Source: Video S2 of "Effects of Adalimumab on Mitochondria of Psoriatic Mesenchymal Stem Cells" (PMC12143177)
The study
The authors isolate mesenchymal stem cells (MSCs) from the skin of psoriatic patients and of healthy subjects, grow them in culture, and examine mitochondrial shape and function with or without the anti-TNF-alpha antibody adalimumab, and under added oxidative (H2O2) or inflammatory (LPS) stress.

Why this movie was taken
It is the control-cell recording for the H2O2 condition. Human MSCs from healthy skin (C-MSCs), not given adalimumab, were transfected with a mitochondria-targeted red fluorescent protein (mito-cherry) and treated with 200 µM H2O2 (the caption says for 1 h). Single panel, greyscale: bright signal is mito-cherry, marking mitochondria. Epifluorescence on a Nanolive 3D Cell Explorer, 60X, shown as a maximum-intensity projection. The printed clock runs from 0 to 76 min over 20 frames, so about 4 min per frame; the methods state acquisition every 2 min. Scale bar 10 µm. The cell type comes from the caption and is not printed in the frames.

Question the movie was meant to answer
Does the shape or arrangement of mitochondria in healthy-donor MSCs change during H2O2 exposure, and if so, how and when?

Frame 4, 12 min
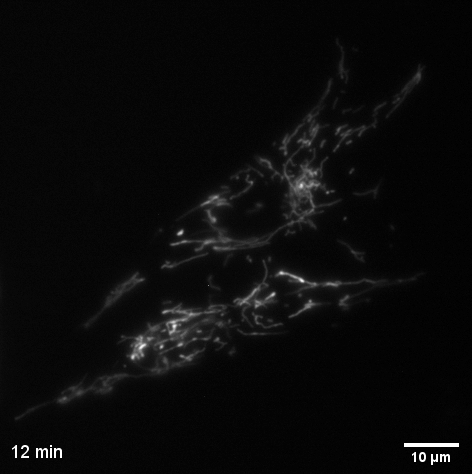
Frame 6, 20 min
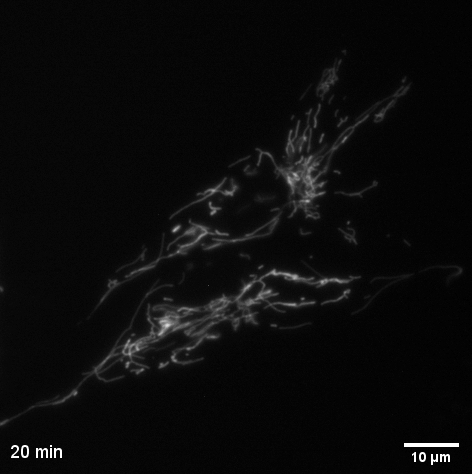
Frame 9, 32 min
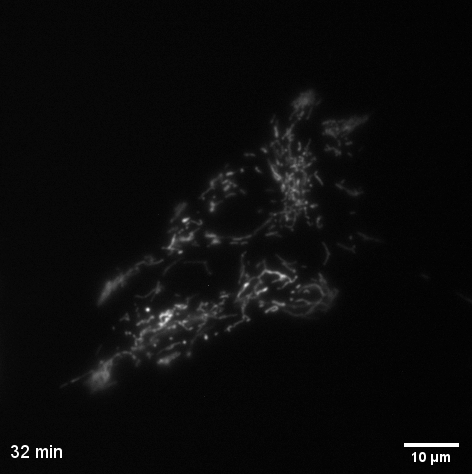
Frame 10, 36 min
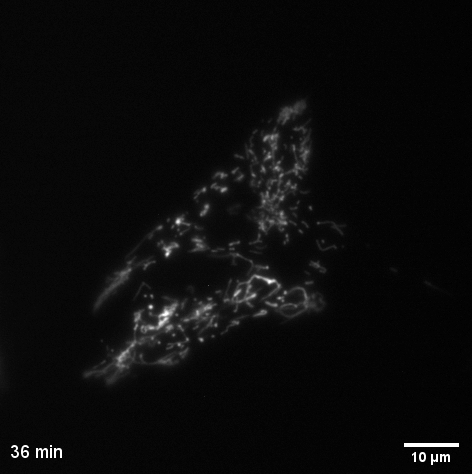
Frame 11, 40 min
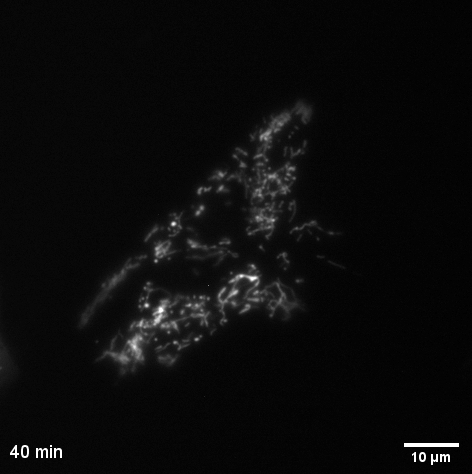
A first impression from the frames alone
Switch-like fission in two cells within one 4 min interval, straight after a lengthening phase. Seen: at 20 min both cells hold their longest, best-aligned threads; at 24 min both are largely rods and dots, including in sparse regions where crowding cannot mimic fission. Known: peroxide can drive OPA1 cleavage and Drp1 fission, and mild stress can cause transient hyperfusion. Inference: the step looks like a crossed threshold (calcium entry, OMA1 activation or the moment of peroxide addition) shared by neighbours, perhaps through the medium or cell contact. A slow dose response would be expected to drift rather than step. The addition time is not given, so 20-24 min might simply mark it.

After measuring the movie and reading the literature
Mitochondria in two cells break up together
In two neighbouring human skin stem cells in one peroxide-treatment movie, thread-like mitochondria shortened in both cells within the same four minutes, and the cells began pulling in their edges at about the same time; the cause was not tested.

What cannot be tested comes first: there is no untreated or light-only movie, no addition time, no calcium record and no second C-MSC peroxide movie. Cause and mechanism are therefore open.

What is seen: in 2 of 2 labelled cells in one field, mitochondria are long and aligned at 20 min and clearly shorter at 24 min. Free ends per 100 px of skeleton sit at 6.4-7.5 from 0 to 20 min, rise to 9.0 at 24 and 10.0 at 28 min, and never return. The rise of 2.61 is about four times the SD of the other intervals. It appears in the upper cell (7.6 to 10.0), the lower cell (5.3 to 9.4) and sparse regions (8.7 to 12.7), at all four thresholds and all blur levels. Frame 7 is the sharpest frame, so lost focus is not the cause.

What goes against a clean switch: a third of the change comes later; some long threads survive; median component length is unchanged and upper-cell weighted length rises, although components merge in crowded areas. The preceding lengthening is slight and coincides with extended processes.

The paired refractive-index movie samples the same cells every 2 min. By eye, threads are long at 22 min and short at 24 min, but the RI end count does not rise in that interval, so the tighter dating is visual only. Cell processes retract over the same minutes. Fixed boxes over both nuclei brighten at 18-20 min, which may be early contraction or mere movement; tracking failed.

Elsewhere, 0 of 4 mito-cherry movies show a lasting step. PSO H2O2 stays near 8 until a late small rise; ADM-PSO H2O2 climbs gradually from 7.7 to about 13.5; the LPS movies drift, with one reversible +2.13 blip after a blurred frame. Cell type or stimulus differs in each.

The source paper reports extensive C-MSC fragmentation and shows these cells at 0 and 76 min only, without time course or addition time. The nearest other opened paper shows that 200 uM H2O2 fragments mitochondria, through OMA1, in fixed cell lines. Fast calcium-actin responses and light effects on mitochondria are also published.

I conclude that this is a sharply timed example, in two cells, of a known response. Two cells in one medium would be synchronous if peroxide arrived at one time, so synchrony shows neither a threshold nor communication. All that is left as new is the timing in one pair of cells.

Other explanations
(a) Time-locked to peroxide arrival or another medium event near 16-22 min (about 20%): addition time unstated; explains synchrony without any threshold. RI shifts at 18-20 min fit. Against: no comparable step in 2 other H2O2 movies, but those are other cell types and dishes. (b) Retraction shortens or buckles mitochondria mechanically (about 10%): for, it coincides with retraction; against, discrete dots also appear in central and sparse areas. (c) Phototoxicity threshold (about 8%): for, epifluorescence and no light-only control; against, 0 of 4 other movies lit by the same method step persistently, though expression and exposure are unknown. (d) Focus, segmentation or splice artefact (about 2%): against, frame 7 is sharpest, blur controls, same change by eye in RI contrast; for, the LPS C-MSC movie gives a one-frame metric blip of +2.13 at the same clock time.

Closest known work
Nearest opened: PMC6272060 (passages): 200 and 400 uM H2O2 fragments mitochondria in H9c2 and 143B cells, with OMA1 needed for OPA1 cleavage and fragmentation; same stimulus, dose and outcome; differs in fixed imaging, cell lines, no live timing. PMC12143177 (source, opened): same cells and outcome, endpoints only. What is left as new: only the live timing in 2 cells of one field. PMC5140269 (opened, passages): calcium-triggered cell-wide actin reset in seconds to minutes; no peroxide; mitochondria shown to stop moving. PMC11853634 (opened, passages): light changes mitochondrial shape in dermal fibroblasts with reduced fission; different phenotype. PMC4755738 (not opened, abstract opening): ionomycin gives rapid actin then Drp1 on mitochondria; other stimulus. PMC10533892 (not opened, abstract opening): mitochondrial H2O2 photogeneration with transient hyperfusion.

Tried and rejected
Component lengths: merged networks dominate; median unchanged and upper-cell weighted length rose, so they do not support the step. RI skeleton in the upper-right region: ends did not rise at 22-24 min, length noisy. Static-bead check for stage drift: boxes missed the beads, so drift at 18-20 min is unresolved. RI cell area: segmentation jumps as neighbours merge, discarded. Tracked nuclear brightness: script error, no result. Defocus, bleaching and display change rejected. The one-frame jump of +2.13 in the LPS C-MSC movie at 24 min reverses next frame and follows a blurred frame; it sets the false-positive scale, so persistence rather than step size is what separates the main event.

